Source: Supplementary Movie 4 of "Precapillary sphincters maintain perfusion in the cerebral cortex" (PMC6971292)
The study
The authors use two-photon microscopy in living mice to examine precapillary sphincters, mural cells that encircle a narrow stretch of vessel where a capillary leaves an arteriole, and ask what part they play in brain blood flow.

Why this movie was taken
It looks at blood cells at sphincters in the living brain. It has two clips, one after the other. The first is from an experiment with a craniotomy; the second is from a thinned-skull experiment and covers two sphincters on a pial (brain surface) arteriole. Red is dsRed under the NG2 promoter, marking mural cells; green is FITC-dextran in the blood plasma, filling the vessel lumen. Red blood cells are unlabelled and appear as dark shapes or streaks. The thinned-skull mice were anaesthetised NG2-dsRed mice. The text cites this movie in its section on cortical spreading depolarization, but the movie description does not say whether any was triggered in these clips. A clock is printed in the frames and may restart with the second clip; the frame interval is not stated. Scale bar 10 µm in both clips.

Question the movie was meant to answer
How do red blood cells behave at the sphincter and in the branch beyond it over time?

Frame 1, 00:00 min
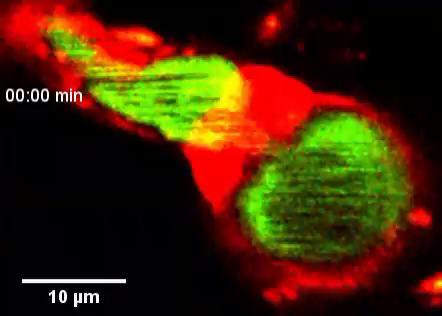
A penetrating arteriole, cut across, is feeding a first-order capillary through a precapillary sphincter. The sphincter is an NG2-dsRed mural cell, and the two bright dsRed masses flanking the neck are probably its cell body and encircling cytoplasm sectioned on either side of the lumen. Dimmer mural cells ring the arteriole and continue along the branch. Beyond the neck, the lumen swells into a bulb and then tapers into the capillary.

From other work, such sphincters are contractile. Because resistance rises steeply as radius falls, small changes in tone here can set the branch's flow and shield the capillary bed from arteriolar pressure. Mouse red cells, about 6 µm across, must deform to pass a narrower neck. The movie tests how steadily they do so.

At this moment the sphincter is narrow but apparently open: FITC-plasma continues faintly through a neck of perhaps 3–4 µm, against roughly 16 µm in the arteriole and 7–8 µm in the bulb. Red cells interrupt the plasma signal as short streaks in the bulb, so they are reaching the branch and moving quickly relative to the line scan. The arteriole core is darker, packed with cells, and a plasma-rich margin borders the wall, including near the branch mouth. One frame cannot give flux or speed.

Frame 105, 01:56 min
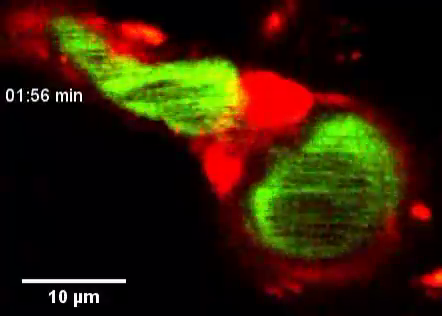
The vessels answered a stimulus with a brief dilation, then settled narrower than where they began. "Stimulation" is marked from about 00:25 to 00:47. Within seconds the arteriole lumen widens from about 15 to 17 µm, and the proximal capillary widens proportionally more, from about 4.3 to 6.3 µm. By 00:50–00:58 the arteriole is back near 15.7 µm, and from about 01:15 it stays near 14.5 µm. This speed suggests functional hyperaemia, probably to sensory input: mural cells relax as neurons become active, then regain tone with a mild undershoot. The slow, severe constriction known from spreading depolarization is not seen.

The sphincter probably relaxed too. FITC-plasma in the neck brightens about fivefold during the dilation, returns to its starting level near 01:00 and is fainter still by 01:15. In other work, sphincters dilate more than any neighbouring segment to sensory stimulation (PMC12634987). The smaller dsRed mass is no evidence of tone, because it shrinks steadily from 00:00, even during the dilation, as slow focus drift or bleaching would make it do.

Red cells keep reaching the branch. At 01:38, one curled dark profile in the bulb, instead of streaks, suggests a cell or cluster lingering or turning beyond the neck; streaks resume by 01:40 and continue to 01:56.

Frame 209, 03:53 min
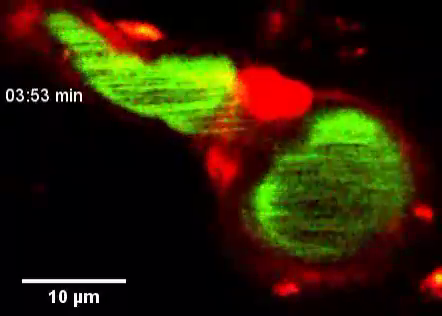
Red cells now stall repeatedly at the sphincter, each time cutting the branch off from cell supply for seconds. The film marks "RBC stuck" five times: near 02:12, 02:23–02:27, 02:34–02:52, 03:06 and 03:19–03:24. In each stall cell streaks vanish from the neck, bulb and capillary, leaving still, uniform FITC-plasma while cells keep streaming in the arteriole. Between stalls, streaks are back in the next sample, about 2 s later, so a plug clears all at once.

The bulb collapses with each stall, as expected when arteriolar pressure no longer reaches it. Its width falls from about 7.5 to 6 µm as the streaks disappear, sinks to about 5 µm during the longest stall, and rebounds when flow returns. So fast a switch fits a plug better than mural-cell contraction. Most cells already past the neck seem to drain onward, but at 02:12 and 02:23 a dark gap in the proximal capillary is probably a cell left standing there. At 03:06 a smooth-edged dark notch replaces plasma at the neck end of the bulb and may be the plugging cell; elsewhere it is not resolved.

The arteriole does not constrict. It widens slightly to about 15.3 µm from 02:34, close to its pre-stimulus size, so the failure is local to the branch entrance. Its earlier narrowing cannot by itself explain the later stalls.

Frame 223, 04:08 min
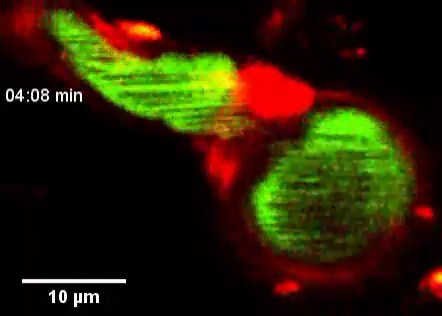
The sphincter is passing red cells without a visible stall in these 15 s. Cell streaks recur at the neck and throughout the bulb and proximal capillary, while the arteriole stays near 15 µm and the bulb stays filled out. The NG2-dsRed masses barely change. After the five earlier stalls this is another open period, not proof that the entrance has become safe: open stretches between stalls have ranged from a few seconds to about half a minute. With no visible change in tone, the plugs look like intermittent events at a tight passage, although a slight neck dilation could go undetected here.

The number and position of streaks in the bulb vary from moment to moment. Around 03:57–04:02 the side next to the larger sphincter mass holds mostly FITC-plasma, while cells run along the opposite side; by 04:06–04:08 streaks spread across more of the width. Cells probably arrive unevenly and leave the neck as an off-axis jet, with a sheltered plasma pocket beside it. The persistent plasma-rich margin at the branch mouth may add to this by feeding in a fluctuating mix of plasma and cells.

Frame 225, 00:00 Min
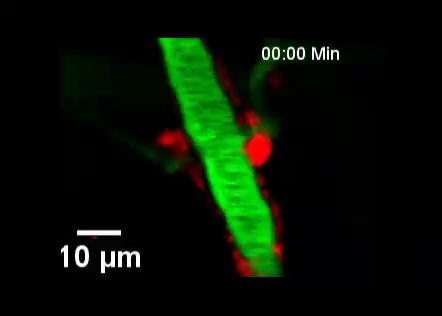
The clip has changed to another preparation, so nothing here continues the earlier events. A pial arteriole, now cut lengthwise, supplies two branches leaving on opposite sides at nearly the same level, each with NG2-dsRed mural cells at its origin. One origin has a rounded bright mass, about 6–7 µm across and probably a sphincter cell body, with a smaller mass across the neck, probably the same cell's encircling cytoplasm. The beaded dsRed along the arteriole wall fits smooth muscle cells cut in cross-section. Sphincter-like cells here, under thinned skull, argue that they are not a product of opening the skull.

Red cells stream through the arteriole, shadowing the FITC-plasma as fine streaks across a lumen of about 9–11 µm, with brighter plasma along parts of the wall. Both branches are faint, so they may lie partly outside the focal plane. The two entrances nevertheless differ. At the rounded cell, plasma bridges arteriole and branch, so that sphincter appears open. Opposite, no plasma is visible in the neck and only a small, smooth remnant of lumen lies beyond it, without cell streaks. That entrance may be plugged, closed or out of plane; a single frame cannot say which.

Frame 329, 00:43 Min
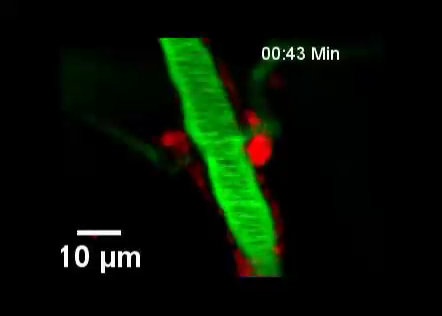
The two sphincters admit blood intermittently, each switching on its own. The branch opposite the rounded mural cell has a dark neck until 00:11, with only a remnant of lumen beyond. At 00:12 plasma crosses the neck and the bulb fills to about 6–7 µm within one sample. It empties again at 00:20–00:28, refills at 00:29 and is lost once more from 00:41–00:42, still shut at 00:43. While it is shut, the capillary beyond holds faint, smooth plasma without cell streaks, so cell entry has stopped.

These changes are most likely stalls, probably a blood cell wedged in the neck, although the movie does not label them. They are complete within about a second, and each state then holds for seconds, while the arteriole and the other branch stay in view unchanged. A focus shift should have altered all of them. At 00:29 a cell-sized dark area lies in the refilled bulb, perhaps the plug just released. The rounded cell's neck fails only briefly, at 00:11–00:12 and 00:22–00:23, when a dark body replaces plasma between its two dsRed masses.

Stimulation is marked from about 00:19 to 00:39, but the pial arteriole shows no clear dilation. Its lumen stays near 10–11 µm and cells keep streaming. The first stall began before the stimulus, so stimulation was not needed for stalling.

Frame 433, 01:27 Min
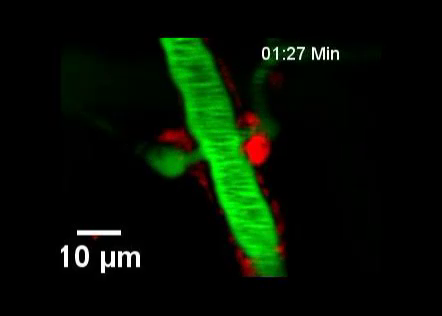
The branch opposite the rounded mural cell alternates between red-cell flow and stalls, and the stalls take two forms. With the neck blocked (until 00:50, briefly at 00:58–00:59, and 01:22–01:25), the neck is dark and the bulb collapses to a streak-free remnant. Its dsRed mass looks rounder then because its inner edge settles into the space the bulb gave up, which fits loss of pressure inside. When the first block clears at 00:51, a cell-sized shadow sits in the refilled bulb, probably the released plug.

At 01:26–01:27 the picture reverses. Uniform plasma fills neck and bulb with no cell streaks, the neck is about twice as bright as in flow, and the capillary beyond turns dark. The plug has probably moved from the neck to the bulb's exit, so arteriolar pressure again fills the bulb while cells still cannot pass.

During flow, between about 01:02 and 01:20, cell streaks cross the neck and run along the bulb side next to the dsRed mass, while the other side holds mostly FITC-plasma. This supports an off-axis jet beside a sheltered plasma pocket.

The rounded cell's sphincter stalls separately at 01:12–01:15, with a dark body in its neck, while the opposite branch keeps flowing. The arteriole stays near 10 µm and full of moving cells, so no delayed dilation appears.

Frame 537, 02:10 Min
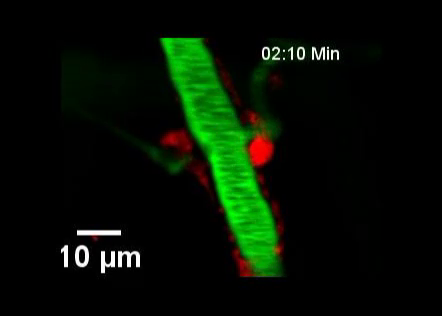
The branch opposite the rounded mural cell regains red-cell flow, then enters its longest stall so far. Uniform, cell-free plasma stands in its neck and bulb until 01:31 while the capillary beyond stays dark. At 01:32 streaks cross the neck and the capillary refills together, as expected if a plug at the bulb's exit has moved on. Cells then flow until 01:56, along the bulb side next to the dsRed mass, with plasma opposite, as before.

At 01:57 the neck goes dark and the bulb collapses to a thin crescent, and it is still so at 02:10. The capillary beyond keeps faint, smooth plasma without streaks, so it has emptied of moving cells but not left the plane. A cell lodged in the neck is the likeliest cause, although sphincter constriction could look similar.

The rounded cell's neck is blocked at 01:32–01:36 and again at 01:57–02:04, with a dark body a few micrometres across in the gap between its dsRed masses; the gap is filled, not squeezed shut. Both entrances fail in the same sample at 01:57 as the tissue shifts sideways by about 0.3 µm, so movement may have contributed. It cannot account for the rest, because the rounded cell's neck reopens by 02:05 while the other stays shut. The arteriole stays near 10 µm with cells streaming, so upstream supply has not failed.

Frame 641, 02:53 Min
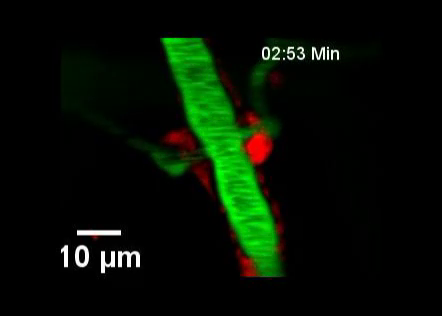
The long stall in the branch opposite the rounded mural cell ends after about 23 s, and its release exposes what is probably the plug. The neck is dark until 02:20. At 02:21 plasma crosses it, and the bulb springs open around a cell-sized dark body. At 02:22 neck and bulb hold uniform plasma while the capillary beyond is dark, and by 02:23 streaks run through. This order fits one cell passing from the neck into the bulb and then squeezing out through the capillary.

Cells then enter along the side in line with the neck, leaving a plasma-rich pocket opposite, which strengthens the jet idea. Flow is interrupted only for a second or two, at 02:29–02:30 and 02:47. The rounded cell's sphincter also fails briefly, at 02:26–02:27, 02:37, 02:40 and 02:44–02:47. Apart from 02:47, when both are shut together, one branch usually flows while the other is blocked, so the plugs look mainly local rather than due to movement of the whole field. The dark body again sits at the arteriolar end of the rounded cell's neck.

Gaps in the capillary's plasma may be red cells in single file. The arteriole stays near 10 µm with cells streaming, and at 02:53 both sphincters are open.

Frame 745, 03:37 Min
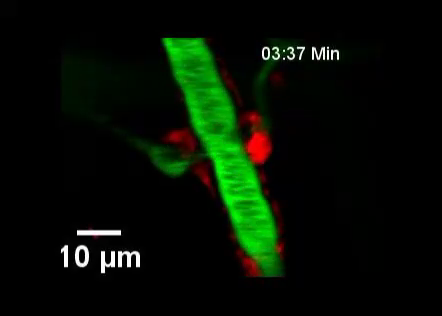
Both branches keep switching between flow and brief stalls, each on its own schedule. The branch opposite the rounded mural cell carries cell streaks for much of this interval but is cut off momentarily at 02:56 and 03:08–03:10, then for about 7 s from 03:20. In that longer stall its neck is dark and only fragments of plasma remain in the bulb, as if non-fluorescent cells occupy it. The other sphincter stays open through it, which a general focus shift would not allow.

At 03:27 neck and bulb fill abruptly with uniform plasma and the capillary beyond darkens; streaks and the capillary return together by about 03:32. This repeats the pattern at 01:26–01:31: a plug probably leaves the sphincter, lodges for a few seconds at the bulb's exit, then clears. The bulb's exit is therefore a second place where passage can fail.

The rounded cell's neck is blocked at 02:58–03:01 and again from 03:28, still so at 03:37. A dark body a few micrometres across sits between its two dsRed masses, and its faint shadow reaches into the arteriole. The sphincter's gap is thus occupied, probably by a blood cell, although an unlabelled white cell would look as dark as a red cell.

The arteriole stays near 10 µm with cells streaming, so no general change in tone is evident.

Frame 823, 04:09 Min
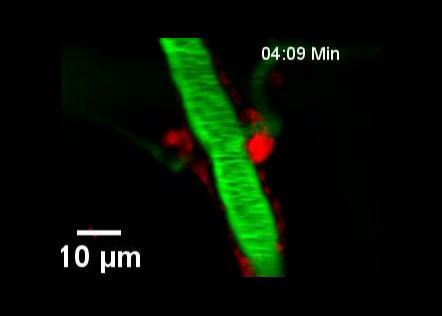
Stalls continue to the end of the film, and for several seconds both entrances are blocked at once. The rounded cell's sphincter stays plugged until 03:47, about 19 s in all and its longest stall, then reopens at 03:48 as plasma refills its neck and the swelling beyond. Throughout that stall the opposite branch carries cell streaks, apart from a brief loss at 03:41, so a plug in one branch leaves its neighbour supplied. At 03:50–03:53 plasma and streaks bridge both necks.

The rounded cell's neck is lost again by 03:58, with its swelling also dark, and returns at 04:07. The opposite branch flows until 03:59, with cells along the bulb side in line with the neck and the plasma-rich pocket beside them. From 04:00 its neck is dark and its bulb is reduced to a remnant, still so at 04:09. The off-axis stream therefore persists across many samples, whenever cells are passing.

Neither loss needs a change of focus: each is abrupt, the capillary beyond the collapsed bulb still holds faint, streak-free plasma, and its dsRed mass moves into the space as in earlier stalls. A slight sideways shift accompanies the 04:00 loss, so movement may add a little. The arteriole stays near 10 µm with cells streaming, so supply to both sphincters is maintained and the interruptions arise at the branch entrances.

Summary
A precapillary sphincter is a narrow neck encircled by an NG2-dsRed mural cell. Red cells must deform to pass it, so its tone can govern a capillary's supply. In the craniotomy clip, cells streamed from a penetrating arteriole into the bulb and branch. During stimulation (00:25–00:47) the arteriole widened from about 15 to 17 µm and the capillary proportionally more, fitting functional hyperaemia; the arteriole then narrowed to about 14.5 µm. From 02:12 the branch stalled five times (near 02:12, 02:23–02:27, 02:34–02:52, 03:06 and 03:19–03:24). Each time streaks vanished, the bulb narrowed and flow returned within about 2 s, while arteriolar cells kept moving.

In the thinned-skull clip, a pial arteriole stayed near 10 µm despite stimulation (00:19–00:39), yet both its branches switched abruptly between flow and stall. The branch opposite the rounded mural cell was collapsed in about a third of samples, for up to 23 s (01:57–02:20). The other was lost in about a quarter, for up to 19 s (03:28–03:47). No severe, lasting constriction like that of spreading depolarization appeared.

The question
Mostly answered. Red cells usually pass the sphincter quickly and unevenly, but passage fails repeatedly for seconds and then recovers all at once, without arteriolar constriction. The stalls are labelled in the first clip. In the second they are inferred: onset and release take about a second, the arteriole and opposite branch do not change with them, and the two branches were shut together about as often as chance predicts. A dark body fills the rounded cell's neck when it is blocked, so a wedged cell explains the losses better than focus or constriction, although small tissue shifts accompany a few. In other work, most capillary stalls in mouse cortex also lasted under 8 s (PMC10495839). Unresolved are cell speed and flux, and whether every plug is a red cell, because a white cell would also be dark.

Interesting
First, some plugs seem to stop twice. At 01:22–01:31 and 03:20–03:31 the neck is dark and the bulb collapsed; then neck and bulb fill with uniform plasma while the capillary beyond turns dark, and finally streaks return. At 02:21 a cell-sized body lies in the bulb between these stages. The bulb's exit may be a second trap, and a stiff cell such as a leukocyte could catch at both. I am fairly confident of the sequence, less of the cell's identity. Labelled red and white cells imaged faster would test it.

Second, the bulb behaves like a pressure gauge: it collapses when the neck is plugged and refills when the block lies downstream. Its dsRed mass moves into the vacated space, so a changing mural outline need not mean contraction. Simultaneous pressure estimates or mural-cell calcium imaging would separate the two.

Third, stalls in the first clip began only after the post-stimulus narrowing, but continued once the arteriole had returned to its starting width; by the end the capillary was slightly wider than at the start. Neck tone may stay raised while neighbours relax. In the second clip the first apparent stall preceded stimulation, so this is a weak guess. Repeated stimulation with neck width and stalls recorded together would test it.

Fourth, cells enter the bulb off-axis beside a plasma-rich pocket (first clip 03:57–04:02; second clip 01:02–01:20 and 02:53). The neck may form a jet with slow recirculation beside it. I am moderately confident of the pattern, less of the mechanism; volumetric imaging with flow modelling could test it.

